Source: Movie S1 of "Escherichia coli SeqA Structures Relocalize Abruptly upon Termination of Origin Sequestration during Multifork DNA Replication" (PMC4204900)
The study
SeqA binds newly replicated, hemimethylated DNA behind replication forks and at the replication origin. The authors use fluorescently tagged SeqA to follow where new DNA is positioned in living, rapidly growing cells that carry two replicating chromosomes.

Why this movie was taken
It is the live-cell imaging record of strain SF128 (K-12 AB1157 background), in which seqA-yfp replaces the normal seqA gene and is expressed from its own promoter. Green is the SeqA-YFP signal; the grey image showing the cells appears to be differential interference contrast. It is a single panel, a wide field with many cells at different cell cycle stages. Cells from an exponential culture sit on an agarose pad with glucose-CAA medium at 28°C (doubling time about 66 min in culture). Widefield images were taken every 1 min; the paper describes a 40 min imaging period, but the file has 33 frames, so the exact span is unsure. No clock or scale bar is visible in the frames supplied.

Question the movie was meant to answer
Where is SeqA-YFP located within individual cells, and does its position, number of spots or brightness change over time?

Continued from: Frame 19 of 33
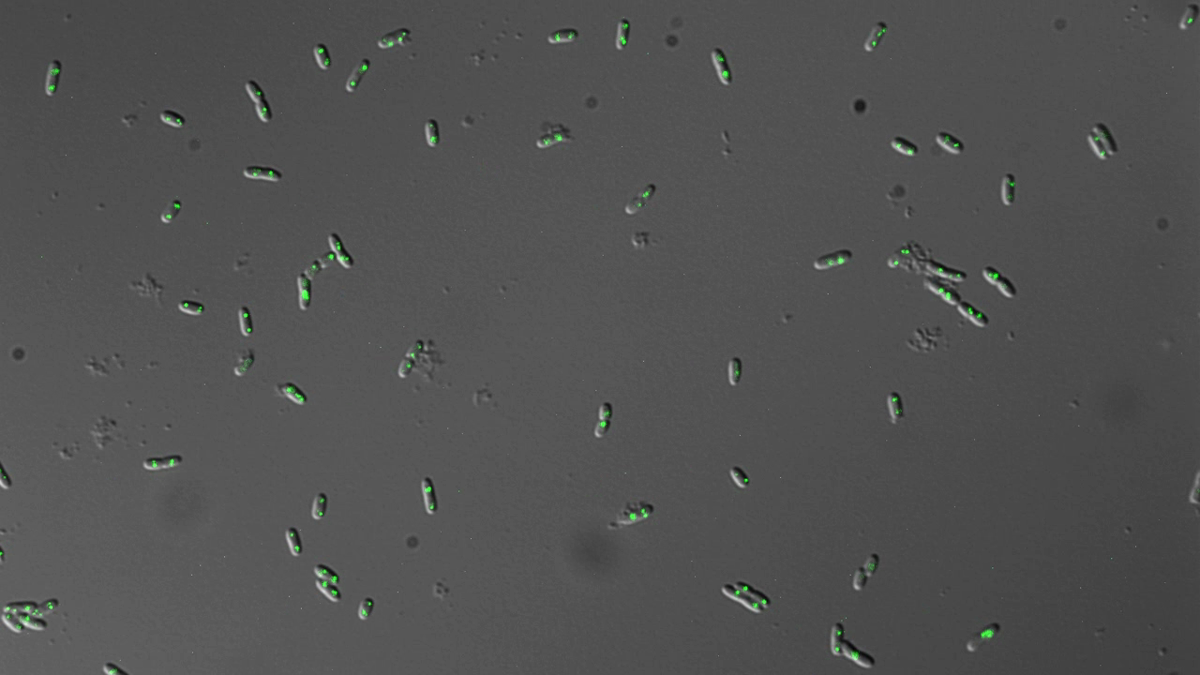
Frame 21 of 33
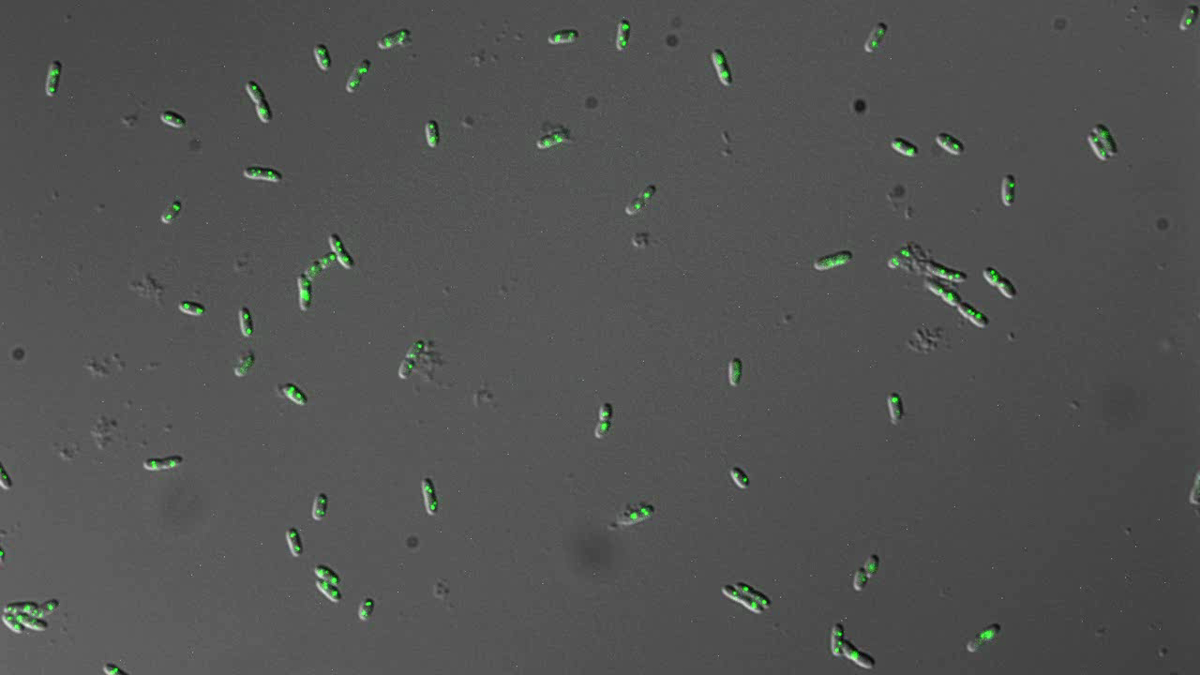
SeqA-bound DNA begins to change layout in two cells beside the clump. In the rod just to its right, the strong cluster that one half had kept from the start stays compact for a minute and then appears as a row of spots spreading toward the pole. In the rod to its left, the two foci that had drawn together near mid-cell give way to one weak focus and then to haze through most of the cell. The first could be tracts separating, and the second SeqA leaving DNA as a round ends, but overall signal more than doubles in the last minute, with a grainier background, so display scaling may exaggerate both.

That shared fading and brightening is not synchronous loss and rebinding: the side-by-side pair goes almost dark and recovers, as does the weaker focus in several rods. Positions are steadier, and the upright rod and the smallest rod keep a focus in each half.

In the long rod near the left-hand debris, the pair in each half closes to one compact focus, and each half still shows essentially one. I gave that pairing too much weight as a step toward lasting separation: the tracts probably move in and out of optical resolution through local motion or slight rotation. The rod at the foot of the chain keeps its strong focus even at the dimmest moment.

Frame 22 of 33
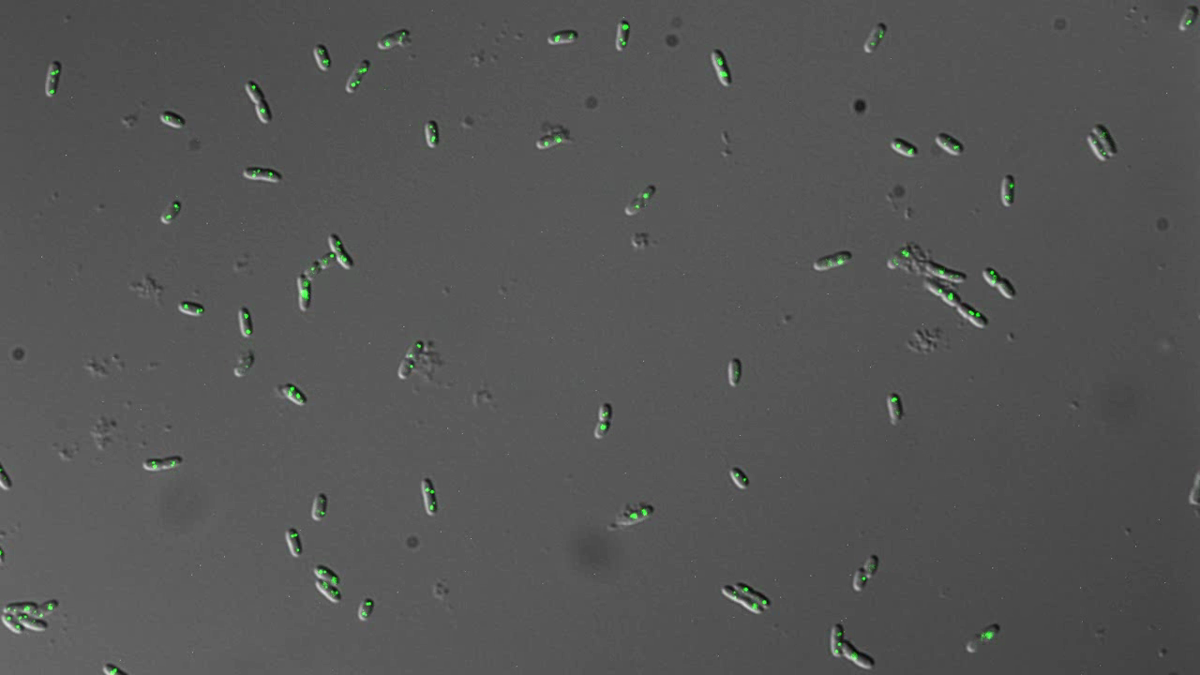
The spread SeqA-YFP cluster in the rod just right of the clump proves real: signal falls in every cell over this minute, yet its half still shows separate foci, one nearer the pole and one nearer the waist. The other half shows only weak signal. The waisted cell above the long rod over the chain has also rearranged: the focus in its upper half now lies close to the pole rather than midway along that half. Newly copied DNA is therefore shifting inside future daughters. In the rod left of the clump the signal stays mostly diffuse, with one focus, so the haze there is not just brighter display.

Paired tracts also reappear where they had merged. In the long rod near the left-hand debris, the focus in each half resolves again into two close spots. The rod with debris at its pole resolves its patch into separate spots, and the short rod above the touching pair at the lower left shows a doublet across its width at one end. Sharper focus could unmask such pairs. In other work SeqA's stretch of new DNA holds its sister duplexes close together (PMC7803763), so these pairs may be different forks' tracts rather than sisters. The smallest rod keeps one focus in each half. Final separation is not visible.

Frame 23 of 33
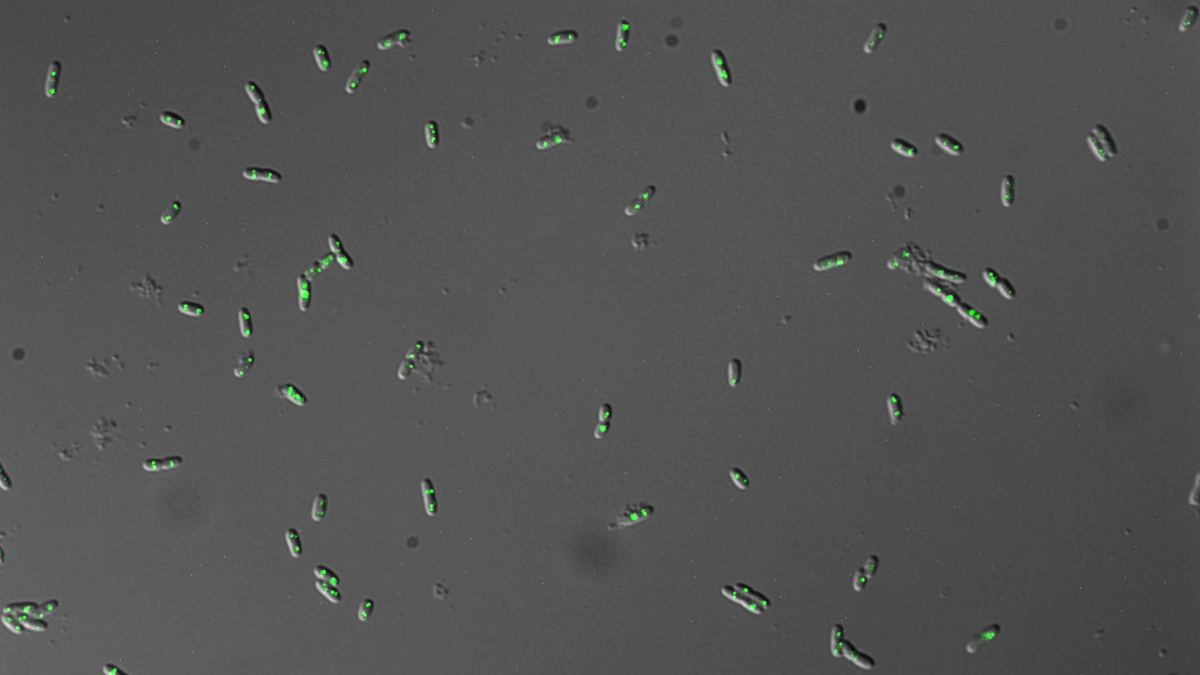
In the ragged cell below the upright rod, diffuse SeqA-YFP condenses within a minute into two compact foci, one toward each end, with a faint spot between. Before the haze it had one focus near mid-cell, so this repeats the single-to-double change in the upright and smallest rods. The short rod left of the isolated rod may be starting the same step, its haze resolving into a weak focus toward one end. SeqA released and then reassembled on new DNA at separated origins would fit, although the ragged outline means damage cannot be excluded. Typical cell signal changes little over this minute, so display scaling cannot explain it.

In the rod just right of the clump, one half keeps its two foci, the other shows a focus toward its far end, and the waist deepens. The long rod near the left-hand debris is also visibly constricting, with SeqA in each half, so newly copied DNA lies on both sides of two closing waists.

Local clustering varies. In the rod with debris at its pole, separate spots become a nearly continuous patch, the small cells in the chain remain speckled, and the strong focus in the rod at its foot broadens. The long rod above the chain holds spots across its width in each half, probably neighbouring forks' tracts side by side.

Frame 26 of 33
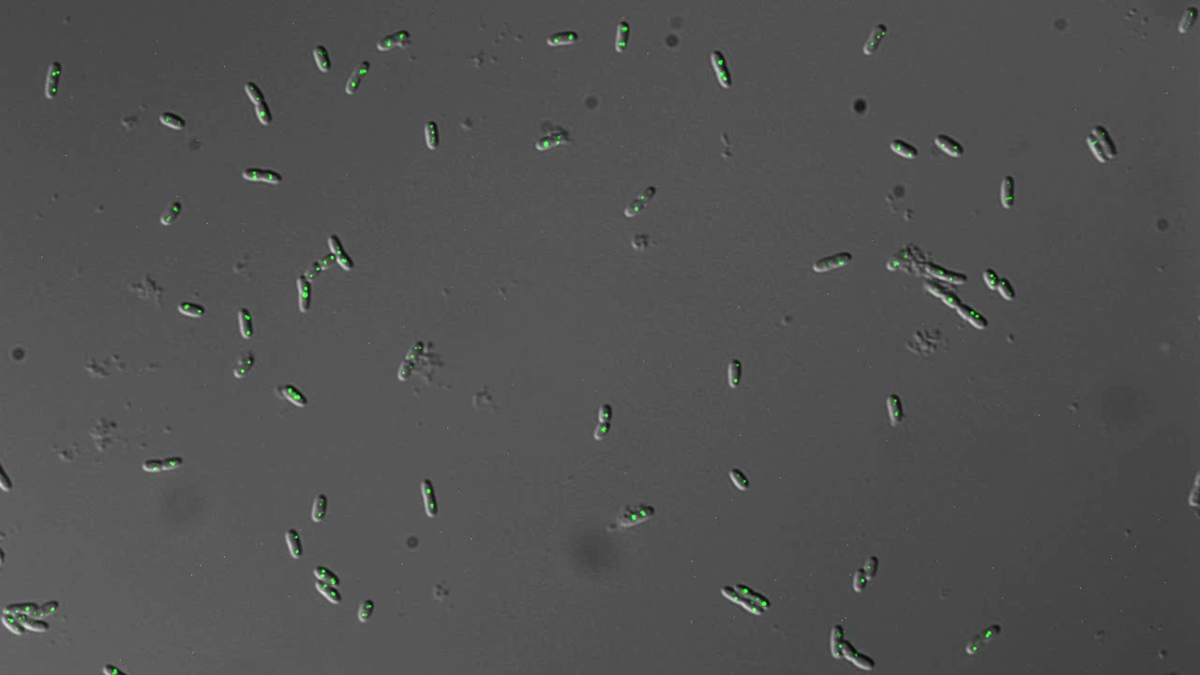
New SeqA-bound sites become established in both halves of several cells. The short rod left of the isolated rod, diffuse or nearly so for several minutes, now has two compact foci about a quarter of its length either side of mid-cell and keeps them for three frames. The ragged cell also keeps its two foci. These cells most simply passed from one mid-cell replication site to two, probably by ending a round and starting at separated origins, although no fork or origin label shows initiation.

The same doubling occurs inside cells preparing to divide. In the rod just right of the clump, each half carries two separated foci, while the waist has deepened and the halves have begun to pivot at their junction. The waisted cell above the long rod over the chain keeps its polar focus and shows another near the waist in the same half. Each future daughter therefore gains its own pair of SeqA sites before visible separation.

Elsewhere broad patches tighten, as in the rod with debris at its pole; falling signal in many cells probably contributes. The dominant focus in the rod at the foot of the chain shrinks until it roughly matches its neighbour, so its earlier dominance was not stable. In the long rod near the left-hand debris, pairs again reduce mostly to one focus per half, while its constriction remains clear.

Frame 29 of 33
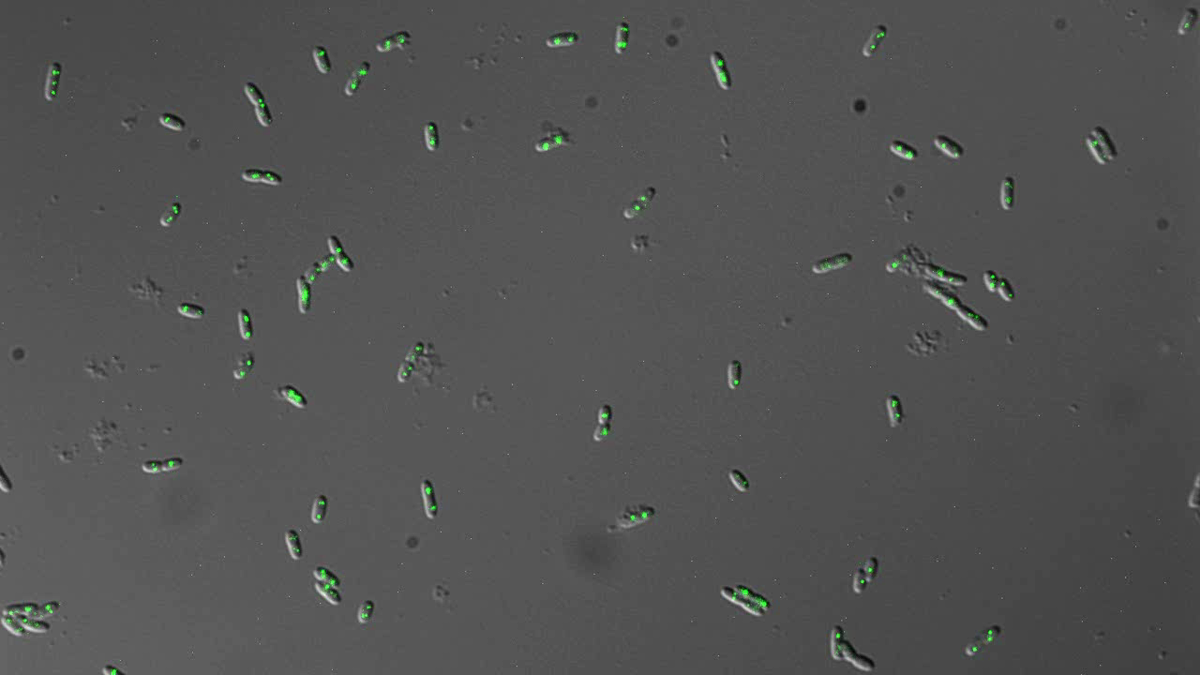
The rod just right of the clump is visibly dividing while both halves keep newly copied DNA. Its halves pivot further out of line at a deep constriction, as daughter cells do when they part, and each still carries two SeqA-YFP foci. Whether the septum has closed cannot be seen. The long rods near the left-hand debris and above the chain also show deepening waists.

In the waisted cell above the long rod, the strong focus in the lower half gives rise to a separate spot beside the waist, then to further spots reaching toward the pole. Its other half already held a polar focus and one near the waist, so the lower half seems to be following the same single-to-double change. Signal rises across the field only in the last minute, after the first new spot appeared. The short rod left of the isolated rod, the upright rod and the ragged cell hold their two foci, so their earlier doubling was not a flicker. The rod left of the clump stays diffuse, with a waist forming, which would fit a finished round before division.

Elsewhere, clusters gather and loosen. In the rod at the foot of the chain, the focus and its neighbour fuse into one elongated patch. Its earlier shrinkage was therefore temporary and is poor evidence of SeqA release by Dam.

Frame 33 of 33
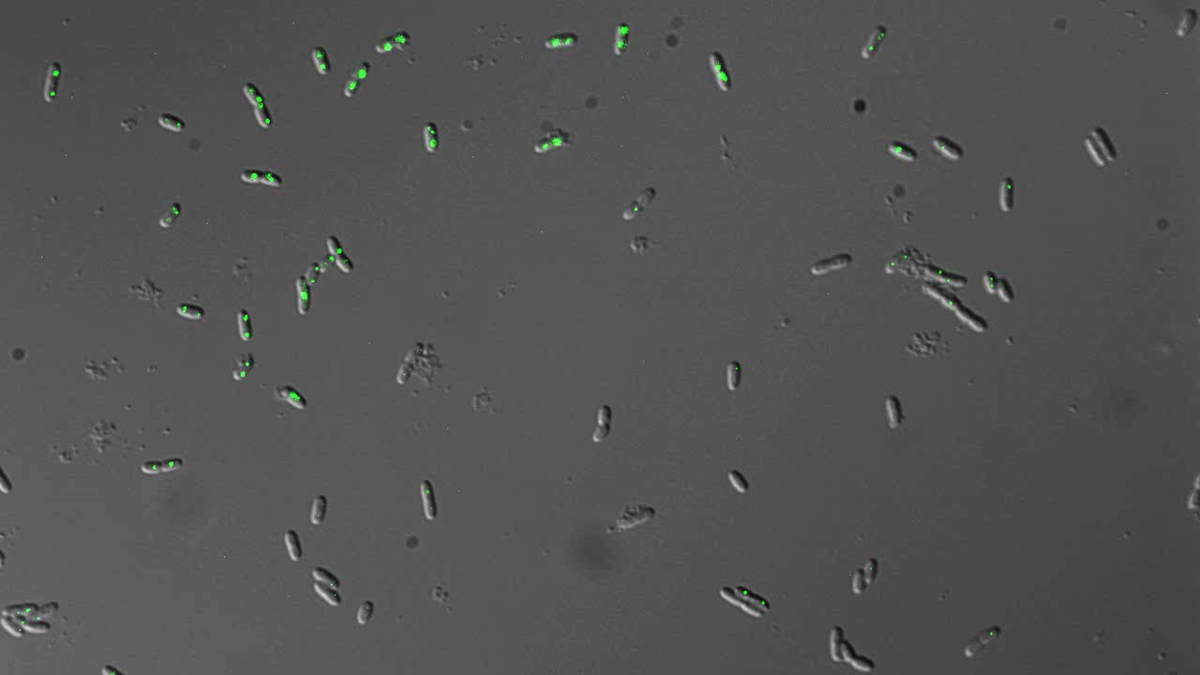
The waisted cell above the long rod now has two SeqA-YFP sites in each half: in its lower half the former single focus is replaced by one beside the waist and one near the pole, and both persist through this interval. Newly copied DNA in each future daughter has thus gone from one place to two, most simply by new replication starting at separated origins or by SeqA-bound sister regions moving apart.

The rod right of the clump continues to divide. Its halves, once in line, now lie nearly parallel and offset at a deep notch, though complete septation cannot be confirmed. The long rod near the left-hand debris narrows further at its waist, with a focus in each half. The narrow-waisted cell below the clump also has a focus in each half until the last minute. In the rod at the foot of the chain, the patch tightens into one main focus, later broadening and tightening again, so local clustering remains reversible.

In the last minute, signal nearly vanishes from many cells in the lower and right parts of the field, while foci enlarge and brighten in several upper cells. Neighbours at different cell-cycle stages would not stop replicating together, so a tilted focal plane or uneven illumination is likelier, and this final drop says nothing about replication.

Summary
SeqA-YFP gathers on hemimethylated DNA behind replication forks, so its foci mark recently copied DNA. Many cells held one focus territory in each half from frame 2 to frame 32 (about 30 min, if frames are 1 min apart), with neighbouring spots inside them repeatedly pairing, fusing and reopening.

Other cells changed lastingly. Four, including one ragged cell, went from one mid-cell focus to one focus in each half: the upright rod (frames 13–15), the smallest rod (15–19), the short rod above it (14–24) and the ragged cell (15–23). The last two passed through several minutes of mostly diffuse signal. The rod left of the clump brought two foci together near mid-cell (frames 2–12), then became diffuse from frame 21. In two waisted cells, each half went from one focus to two. Replisomes elsewhere return to mid-cell near termination and assemble at origins wherever these lie (PMC2288635), so the end of one round and the start of the next is the likeliest reading, though unproven here.

Division also advanced. The rod right of the clump had a shallow waist from frame 1, which deepened from about frame 15; its halves pivoted out of line after frame 20. Septum closure cannot be seen. Measured rods lengthened by only about 9% over 24 frames, where a 66 min doubling predicts about 29%, so growth on the pad was probably slow.

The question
The movie answers much of this. SeqA-YFP lies in discrete foci, at mid-cell in some short cells and in each half of most others. Position and number change little in many cells, but change abruptly and lastingly in those above; close pairs across the cell's width, as in the long rods, are reversible instead. Brightness is least reliable: almost the whole field rises or falls together at frames 4, 16, 17, 21, 22 and 30, and frame 33 loses the lower cells, so focus, illumination or display dominate. The movie cannot show which forks, origins or sister duplexes form each focus.

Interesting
1. *Mid-cell focus to two foci, sometimes through haze.* SeqA may leave DNA at termination and reassemble at two origins; a cluster splitting and separating is the alternative. I am confident of the pattern, moderately of the cause. Test with SeqA, replisome, origin and terminus labels together.

2. *Doubling inside halves of constricting cells.* In the rod right of the clump and the waisted cell above the long rod, each future daughter gains two SeqA sites before visible separation, suggesting replication starts there before birth. Confidence is moderate. Test with a membrane dye, a replisome marker and EdU pulses.

3. *Reversible pairs across the cell's width.* Neighbouring forks' tracts may jostle, but rotation or blur could mimic this. Confidence is moderate to low. Test with fast three-dimensional imaging, with fixed cells as a motion control.

